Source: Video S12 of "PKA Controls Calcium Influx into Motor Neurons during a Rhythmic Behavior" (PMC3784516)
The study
The authors ask how cAMP signalling and protein kinase A (PKA) act in the GABAergic motor neurons AVL and DVB during the C. elegans defecation motor program, a rhythmic behaviour with a posterior body contraction (pBoc) and later an enteric muscle contraction (Exp) that expels gut contents.

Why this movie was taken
It tests constitutively active PKA, expressed in GABAergic neurons, in animals also carrying a loss-of-function mutation in the L-type calcium channel gene egl-19 and a null mutation in the P/Q-type channel gene unc-2. The double channel mutation leaves worms almost completely paralysed, so no other immobilising mutation was used. Young adult, lateral view, tail region, single panel, wide-field 40x. Green is the calcium sensor GCaMP3, expressed in DVB (brighter when calcium rises). The authors measured the synaptic region of DVB; nothing is labelled in the frames. Recorded at 4 frames per second; the printed clock runs from 2 min 09.755 s to 2 min 34.841 s of a longer recording. No scale bar.

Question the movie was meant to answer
Does the GCaMP3 signal in DVB change during this interval, and if so where, when and for how long, and does the tail move?

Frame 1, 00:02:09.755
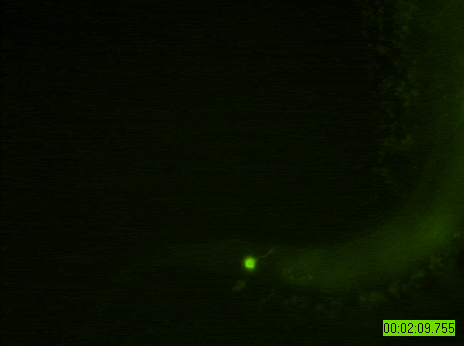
DVB is one of two GABAergic motor neurons that drive the expulsion step of the defecation cycle. In wild-type worms, an intestinal calcium oscillator triggers pBoc roughly every 50 s and releases the peptide NLP-40. NLP-40 activates the receptor AEX-2 on DVB, and signalling through Gs, cAMP and PKA supports calcium entry. About 3 s after pBoc, DVB calcium rises and GABA is released, which excites the enteric muscles through the cation channel EXP-1, producing Exp.

Here PKA is held active, so DVB might fire without waiting for its usual timing cue. The test is whether it can still do so when EGL-19 is impaired and UNC-2 is missing, two likely routes for that calcium.

At this moment DVB shows a bright, compact body, probably its soma, and a thin, much dimmer process running toward the intestine, whose faint glow is probably autofluorescence. A dim patch on the other side of the soma could be part of DVB's neurite out of focus, or other tissue. The synaptic region cannot be assigned confidently. The soma's brightness does not by itself mean high calcium, since it also reflects how much GCaMP3 the cell holds, so this frame serves only as a starting level. One frame cannot show whether the tail is moving.

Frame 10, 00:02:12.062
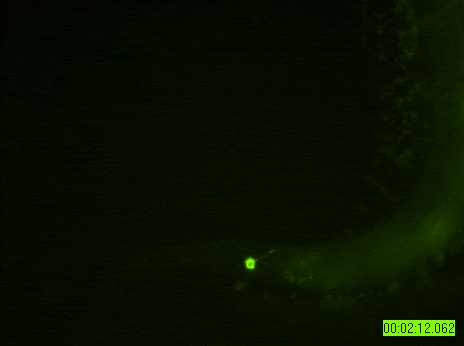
DVB gives no clear calcium response over these 2.3 s. Its soma now resolves into a brighter rim around a dimmer centre, probably GCaMP3-filled cytoplasm around the nucleus, from which GCaMP3 is largely excluded. The intestinal granules sharpen over the same interval, so the focal plane probably shifted, concentrating light in the rim. The printed clock also brightens, so the first frame is a poor intensity reference and a small calcium rise in the soma cannot be excluded.

The process toward the intestine now shows a small bead near its visible end. It may be a varicosity coming into focus, possibly a release site, but its brightening alone is not evidence of calcium entry. The dim patch beyond the soma does not brighten.

The soma and posterior intestine hold their positions, so neither pBoc nor Exp is visible. The paralysis is unlikely to be hiding a pBoc: in another recording of this genotype, pBoc still drags the DVB soma forward by several soma widths. The stillness therefore fits a quiet part of the cycle, and does not yet show whether active PKA can drive DVB without normal EGL-19 and UNC-2 function.

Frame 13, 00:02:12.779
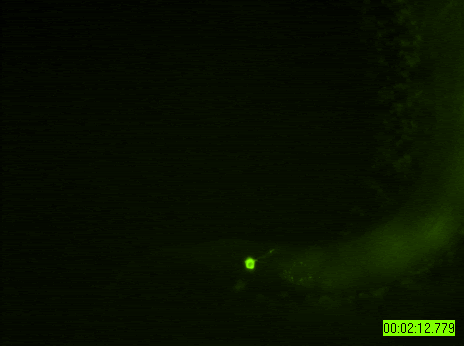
DVB still shows no calcium response across these 0.7 s. Its soma keeps the same bright rim, and the small bead on its process and the dim patch beyond it change no more than the ordinary frame-to-frame variation, so active PKA is not visibly driving a calcium rise at this moment.

The change is in the posterior intestine, anterior to the granules. A compact patch of extra glow appears there within about a quarter of a second, then at once begins to broaden and fade at its centre. A sudden local appearance followed by spreading looks more like fluorescent material released or mixing in the gut than like tissue being pulled, though the source is a guess. GCaMP3 is meant to report from DVB, so the glow should not be read as an intestinal calcium wave.

The granules and the DVB soma stay in place, so the tail has not shortened and no Exp is visible. pBoc is a contraction of the posterior body muscle set off by protons released from the posterior intestine (PMC9120479), so it would be expected to move these very structures.

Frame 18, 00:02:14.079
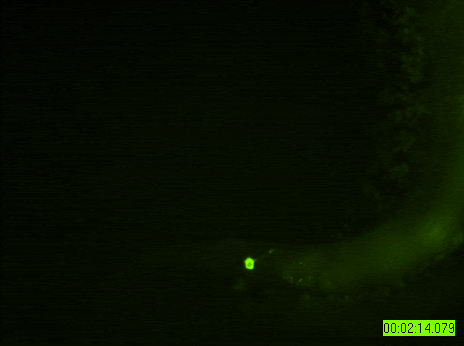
DVB remains without a calcium rise over these 1.3 s. Its soma keeps a bright rim around the probable nucleus, while the thin thread between soma and bead fades and the bead stays about as bright as before. Calcium entry at a release site would brighten the bead. Loss of the thread beside a steady bead and a sharp soma more likely means the thread has slipped out of focus than that calcium has fallen.

The glow in the posterior intestine continues to spread: its centre loses more than a third of its added brightness while the gut around it, in both directions, brightens slightly. This fits fluorescent material dispersing in the gut, and no band of brightening sweeps along it. The granules and DVB soma move hardly at all, so the muscles produce no visible pBoc or Exp, and the glow still has no link to a contraction.

This silence does not yet show that active PKA fails without normal EGL-19 and UNC-2. DVB is normally quiet for most of the cycle, and without a visible pBoc there is no cue from which to time an expected response.

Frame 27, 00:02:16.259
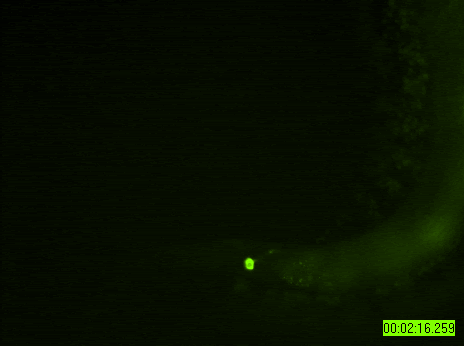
DVB stays quiet through another 2.2 s, and neither pBoc nor Exp is visible. Its soma keeps a bright rim with the probable nucleus still distinct, while the thread almost disappears and the bead blurs and dims slightly. The soma and granules are as sharp as before, so a focal plane that favours them over the process explains this better than falling calcium, and nothing suggests calcium entering a release site.

The faint clumps beside the body anterior to the tail slide steadily, while the intestinal granules and DVB soma stay almost fixed. A pBoc would pull the posterior intestine and tail together, so these clumps are more likely loose material outside the worm, perhaps bacterial food, than tissue moved by a contraction. The earlier patch of gut glow goes on fading and spreading.

DVB has now gone about 6.5 s without a clear response, still far shorter than a wild-type cycle, so this silence does not yet separate a block from a normal pause.

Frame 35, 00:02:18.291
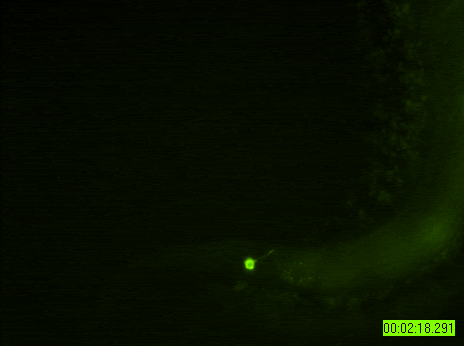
DVB's process comes back into view as a continuous thread from the soma to the bead, mostly in the last half second, but this is probably refocusing rather than calcium entry. The soma does not brighten with it: its rim looks slightly softer, with a wider halo, while the thread sharpens and the intestinal glow and granules also change a little. A shift in depth that favours the process over the soma would do this, and it supports the earlier reading that the process had faded by leaving focus.

A small calcium rise confined to the neurite cannot be excluded. It should brighten further and then decay while the sharpness stays constant, so the next seconds can test it.

The soma and posterior intestine stay in place, so the muscles produce neither pBoc nor Exp. If the neurite signal were real calcium, it would have begun without a visible pBoc.

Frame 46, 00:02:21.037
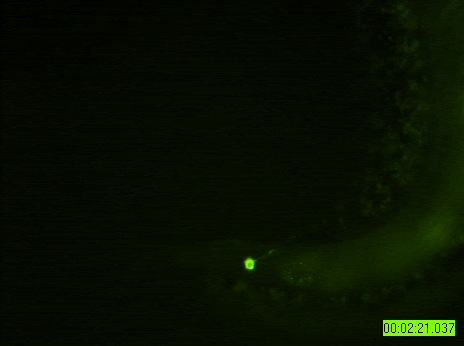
DVB stays without a calcium response for another 2.7 s, and the neurite test from the last note comes out negative. A calcium transient would probably have climbed and then decayed, but the process and its bead hold about the same faint level, while the soma keeps its bright rim and the probable nucleus looks slightly clearer. This favours refocusing over calcium entry, though a small, sustained rise cannot be excluded.

The dim patch beyond the soma now looks like one of a row of similar faint clumps along the nearby edge of the body, so it is more likely loose material, perhaps bacterial food, than DVB's neurite, as the first note allowed.

Those clumps keep shifting while the soma and intestinal granules hold their spacing, so the muscles produce no visible pBoc or Exp. About 11 s of silence is still well within a normal pause between cycles.

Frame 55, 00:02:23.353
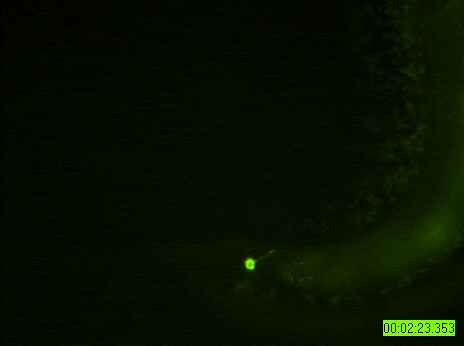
DVB remains without a clear calcium response over these 2.3 s. Its soma keeps the bright rim around the probable nucleus, while the process and bead stay faint. In the last quarter second the process and bead look marginally brighter, just above their ordinary variation, while the soma is unchanged. That could be the first trace of calcium entry in the neurite or one more slight focus shift, and this frame alone cannot decide.

The clumps beside the body now show a clear pattern: they slide along its inner edge toward the tail at a nearly constant speed, while DVB's soma and the intestinal granules barely move. Muscle contraction would displace tissue in a brief pull and release, so this steady drift fits loose material, probably bacterial food, carried by fluid outside the worm.

The muscles produce no visible pBoc or Exp. DVB has now been quiet for nearly 14 s, still too short to distinguish a block from a pause.

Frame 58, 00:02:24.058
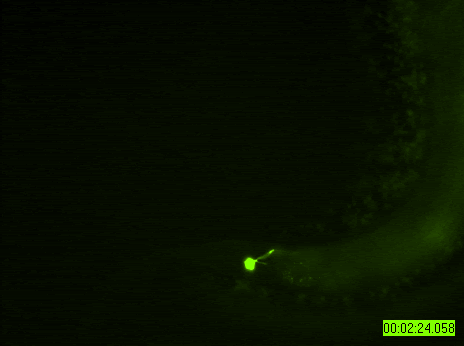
DVB now fires a calcium transient, ending its silence, and its neurite leads. By 2:23.589 GCaMP3 has risen clearly in the process between soma and bead and a little in the bead, while the soma has hardly changed. A quarter second later the process and bead are near their peak, the short second branch near the soma stands out, and a faint continuation shows beyond the bead. The soma saturates then and is still expanding at 2:24.058. The intestinal granules keep their sharpness and position, so calcium entry explains this far better than refocusing. The order suggests that calcium first enters, or builds up fastest, in the thin neurite; the larger soma would also fill more slowly.

DVB can therefore raise calcium strongly without UNC-2 and with impaired EGL-19. Residual EGL-19 activity, another channel or internal stores could supply it; this movie alone cannot show that active PKA is the trigger. AVL, which also expresses the PKA transgene and is coupled to DVB by INX-1 gap junctions (PMC9120479), could have fired first.

No pBoc occurred in the 14 s before the rise, and no Exp is visible yet. In another recording of this genotype, pBoc is large and DVB's rise follows it by about 5 s, so the weakened muscles would not have hidden such a cue. DVB appears to have fired between cycles.

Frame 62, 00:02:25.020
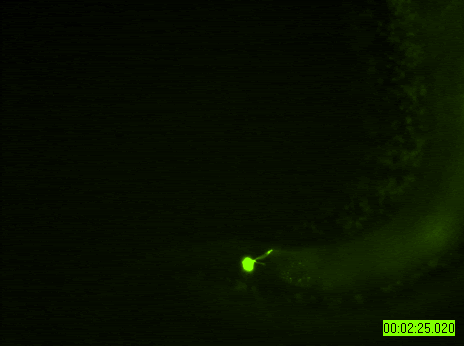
DVB holds its calcium high through the next second, and its soma catches up. The process, its short branch and the bead stay at the level they reached within half a second, while the soma's bright outline and halo keep spreading to about twice their earlier gain, so somatic calcium is probably still rising, although saturation hides the true level. Continued entry or slow removal is probably sustaining the signal. GCaMP3 itself is unlikely to be holding it up, since in the wild-type recording of this study the same sensor rises and falls in DVB's process within about 1.5 s.

The soma, bead and intestinal granules creep together toward the tail by a small fraction of a soma width. This is the fastest shift of the clip so far and begins within about half a second of the calcium rise, so a weak muscle effect cannot be excluded. It is not a recognisable Exp: in wild type the soma is jerked toward the head by about ten times as far within half a second.

DVB's calcium rise is therefore not yet matched by a visible expulsion. Loss of UNC-2 could reduce GABA release, and impaired EGL-19 could weaken the muscle; freely moving egl-19; unc-2 worms lack expulsions (PMC9120479). Firing at the wrong phase may also matter, because the authors report that out-of-cycle spikes with both channels intact usually produce no Exp.

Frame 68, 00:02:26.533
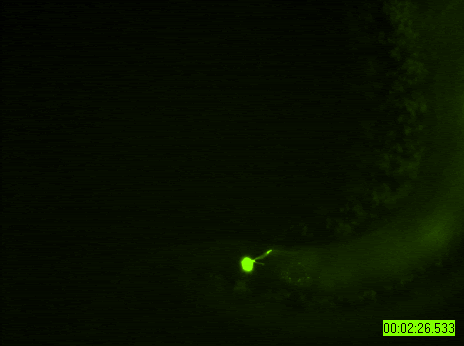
DVB keeps its calcium high for another 1.5 s, so the response has now lasted about 3 s with no recovery. GCaMP3 still saturates the soma, whose halo has levelled off at its widest, and the bead, the short branch and the whole length of the process stay at their peak level. A flat plateau in both thin neurite and soma suggests that calcium entry or release is balancing clearance. It already outlasts the wild-type signal in this process, which points to prolonged calcium rather than to the sensor, though saturation hides any change at the somatic peak.

The enteric muscles still show no visible Exp. DVB and the intestinal granules creep slightly farther tailward together, ever more slowly, and the gut farther forward shifts less. That could be a slow slide of the body or a slight lengthening of the tail region, but it lacks the quick pull and release of an expulsion. The strong rise in DVB thus remains unmatched.

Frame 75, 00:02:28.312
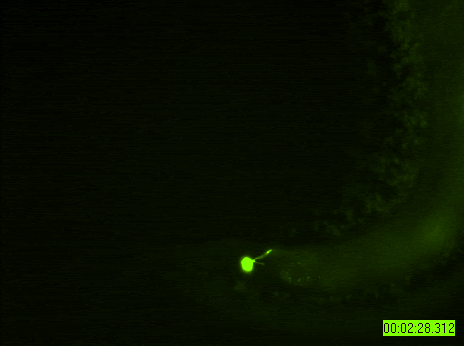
DVB still holds its calcium high nearly 5 s after the rise began, with no measurable recovery anywhere. GCaMP3 in the bead, the middle of the process and the short branch stays at the plateau it reached in the first half second, apart from brief flickers, and the saturated soma keeps a similar or slightly wider halo. In the wild-type recording of this study the same process returns to rest within about 1.5 s, so this prolonged plateau is the striking feature. It fits calcium entry that fails to shut off promptly, as active PKA might cause, but slower clearance would look the same.

DVB's soma and bead now almost hold their positions: the tailward creep has levelled off without a recoil, which is unlike a twitch. The enteric muscles still show no visible Exp, and no pBoc follows, while the clumps outside the body keep drifting.

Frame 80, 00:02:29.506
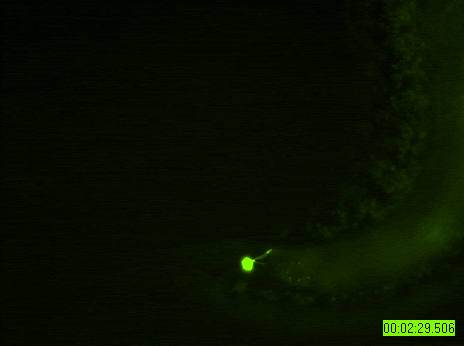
DVB's plateau now gives way, about 6 s after the rise began. Most of the process stays near its peak until about 2:29.3, with the bead dipping slightly first. Then, within a quarter of a second, GCaMP3 dims together in the bead, the middle of the process and the short branch, and the soma's bright area shrinks for the first time. The intestinal granules stay comparably sharp and the bead keeps its narrow shape, so falling calcium explains this better than refocusing. Every part of DVB is still far above rest.

The whole neuron turning down together suggests that the calcium source, perhaps a sustained depolarisation, is ending, so that pumps and buffers now remove calcium faster than it enters.

The soma, bead and granules hold their positions, so the enteric muscles have shown no visible Exp from the rise into early recovery.

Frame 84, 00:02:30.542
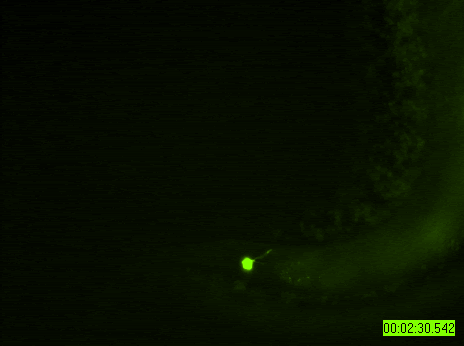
DVB's calcium recovery is now clear, about 7 s after the rise began, and the neurite leads it as it led the rise. Over this second GCaMP3 in the bead and the middle of the process loses more than four fifths of its gain, passing the half level at about 2:29.9, and the short branch fades almost to the limit of detection. The process stays in place and the intestinal granules keep similar sharpness, so this confirms falling calcium rather than defocus. The fall takes a little over a second, slower than the half-second rise, as expected if entry has ended and pumps and buffers are clearing what is left. That the sensor can drop this fast shows that its own kinetics did not create the preceding plateau.

The soma lags: its bright area has lost only about half its gain and its nucleus is still hidden. A larger volume per unit of membrane would clear more slowly, and saturation also delays the visible fall. The transient is ending throughout the cell, so active PKA is not holding DVB's calcium permanently high.

The soma, bead and granules stay fixed, so the muscles show no visible Exp or pBoc during recovery.

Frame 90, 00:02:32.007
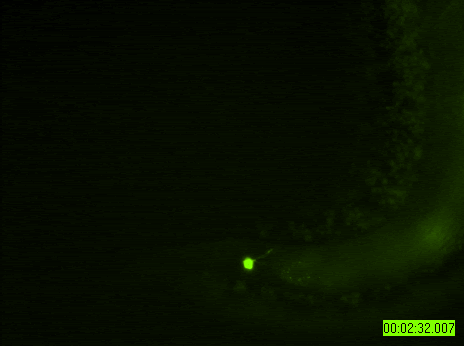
DVB's neurite reaches rest while its soma is still recovering, about 8.5 s after the rise began. The bead is back at its level before the transient by about 2:31.3, the middle of the process is nearly there, and the short branch is barely detectable. In the soma, GCaMP3's saturated area and halo shrink further, and a faint darker point appears near its centre, perhaps the nucleus beginning to show again as the surrounding cytoplasm dims. No second rise interrupts the clearance.

From about 2:31, DVB's soma and the granules creep slightly forward together, beginning to reverse the tailward shift that accompanied the transient. The slow return as calcium falls could be relaxation after a very weak muscle response or simply the body sliding back, and it is far too small and slow for pBoc. In the last quarter second a compact patch of glow appears in the intestine farther forward, much like the patch seen early in the clip. Neither that earlier patch nor this one comes with an abrupt movement of the tail, so fluorescent material released or mixing in the gut remains likelier than contraction. The enteric muscles show no visible Exp.

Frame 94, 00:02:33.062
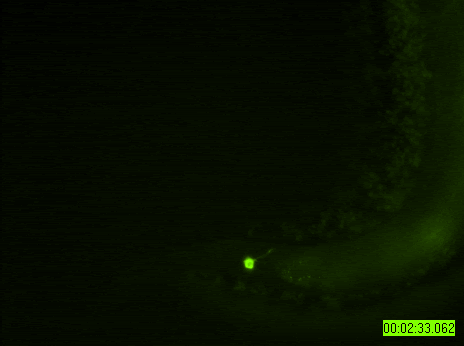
DVB's soma is now almost recovered, about 9.5 s after the rise began. The faint dark point of the last note grows over this second into a distinct dimmer centre, most likely the nucleus reappearing as GCaMP3 in the surrounding cytoplasm falls below saturation. The process stays in place and in focus, which favours falling calcium over refocusing. The rim is still a little brighter and more saturated than before the transient, whereas the bead and process, already at rest, change little. The soma therefore recovers last, by roughly two seconds; its larger volume probably explains much of this, although saturation prevents an exact comparison of clearance rates.

The compact glow farther forward in the intestine fades and loses its sharp outline. DVB's soma and process creep very slightly farther forward, without a quick pull or release, which favours a passive shift or slow relaxation over a new contraction. The muscles produce no visible pBoc or Exp, and DVB shows no second calcium rise.

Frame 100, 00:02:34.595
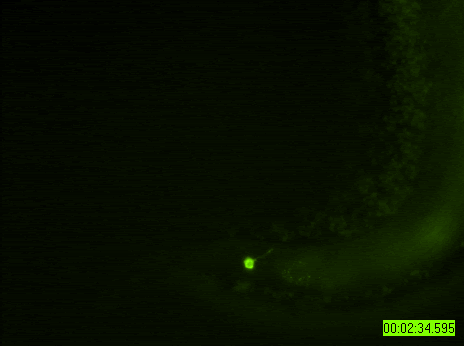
DVB's calcium is back at its resting level about 11 s after the rise began. In the soma, GCaMP3 has dimmed until the probable nucleus forms a clear dark centre inside a thinner rim no brighter than before the transient. The bead and the middle of the process are also at or slightly below their starting level, so no calcium signal is left there to clear. A small focus change or some bleaching could account for the slight undershoot.

The soma, process and intestinal granules hold their positions while the clumps outside the body keep drifting, so the muscles again produce no visible pBoc or Exp.

Over this recording DVB made one strong transient, seen first in the process and then in the soma, without a second rise. It can therefore raise calcium without UNC-2 and with impaired EGL-19, probably through residual EGL-19 or another source. No pBoc came before it, which fits an out-of-cycle spike of the kind the authors report with active PKA. A single event still cannot show that PKA drove it.

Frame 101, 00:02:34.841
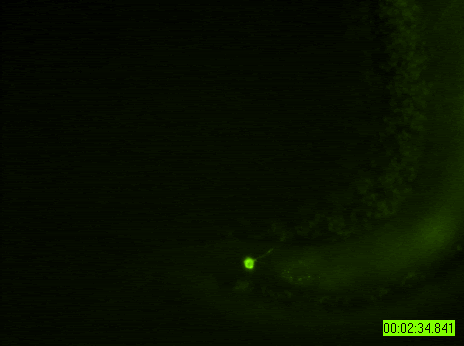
DVB does not visibly change over this last quarter second. Its soma keeps the bright rim around the probable nucleus, and the process and bead stay faint. The thread looks a little more continuous and the intestinal granules a little sharper, so a slight focus shift within frame-to-frame variation explains this better than new calcium entry. The soma and granules hold their positions, and the muscles produce no visible pBoc or Exp.

The recording therefore ends with DVB at rest, about 11 s after its single transient began. Calcium in the process rose within about half a second, stayed high for about 5.5 s and was nearly gone 1.5 s later, with the soma lagging in both directions. At 25 s, the clip is only about half a wild-type cycle, so it cannot show whether this firing is rhythmic. An intestinal cue that the weakened muscles failed to express is unlikely, because worms of this genotype perform an obvious pBoc in another recording; DVB most likely fired between cycles.

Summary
DVB is a GABAergic motor neuron that drives the enteric muscles. In wild-type worms, the intestinal pacemaker triggers pBoc and releases NLP-40, which acts through AEX-2, Gs, cAMP and PKA to promote calcium entry in DVB, then GABA release and Exp. Here PKA is held active, EGL-19 is impaired and UNC-2 is absent.

DVB stayed quiet for nearly 14 s; small changes in its soma and process fitted focus drift. The process brightened clearly by 2:23.589, before the soma, and was near its peak by about 2:23.8; the soma kept rising until about 2:25. Calcium stayed high for about 5.5 s. The process fell from about 2:29.3, was half recovered by 2:29.9 and the bead was at rest by about 2:31.3. The soma lagged, its probable nucleus reappearing by about 2:33, and was at rest by about 2:34. No second rise followed. The muscles produced no visible pBoc or Exp throughout. Another recording of this genotype shows an obvious pBoc about 5 s before DVB's rise, so this transient most likely occurred between cycles.

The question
Yes, DVB's GCaMP3 signal changes, once. It rises in the process, bead and short branch from about 2:23.6 and in the soma a fraction of a second later, stays high until about 2:29.3, and is at rest by about 2:34, roughly 11 s in all; the process is above its half level for about 6 s. Frames 2:16.259, 2:25.020, 2:30.542 and 2:34.841 show rest, plateau, recovery and rest. The tail makes no abrupt contraction. DVB and the intestinal granules creep tailward by about a fifth of a soma width during the first 4 s of the transient and partly return as calcium falls.

The movie answers this clearly for a strong transient and partly for its details: somatic saturation hides the peak, and the bead is only a probable synaptic region. It cannot show that active PKA caused the event.

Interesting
1. DVB's high calcium in the process lasts about 6 s, against about 1.5 s in this study's wild-type recording. The sensor is not the cause, since it falls quickly in wild type and again at the end of this transient. Active PKA might prolong entry, or clearance might be slow. The long signal is fairly certain, its cause is not. Unsaturated recordings with and without active PKA in the same double mutant would test this.

2. DVB's neurite leads its soma, both in the rise and in the recovery. The same order of rise appears in the study's other active-PKA recordings, including one with both channels intact. Excitation may start in the neurite, perhaps passed from AVL through INX-1 gap junctions (PMC9120479), or the thin neurite may simply fill and clear faster. The order is fairly certain, its cause is not. Simultaneous AVL and DVB imaging at higher speed, with and without INX-1, would separate these; removing other channels or store-release genes could locate the calcium source.

3. DVB's strong rise has no visible Exp. GABA release may fail without UNC-2, or the muscles may respond poorly with impaired EGL-19; freely moving egl-19; unc-2 worms lack expulsions (PMC9120479). A third possibility is that firing out of phase is ineffective, because the authors report that out-of-cycle spikes under active PKA usually give no Exp even with both channels intact. The mismatch is moderately certain, since tiny twitches could be missed and the slow creep is unexplained. Muscle calcium imaging during DVB activation at set phases of the cycle, with EGL-19 restored only in enteric muscle or UNC-2 only in DVB, would separate these.

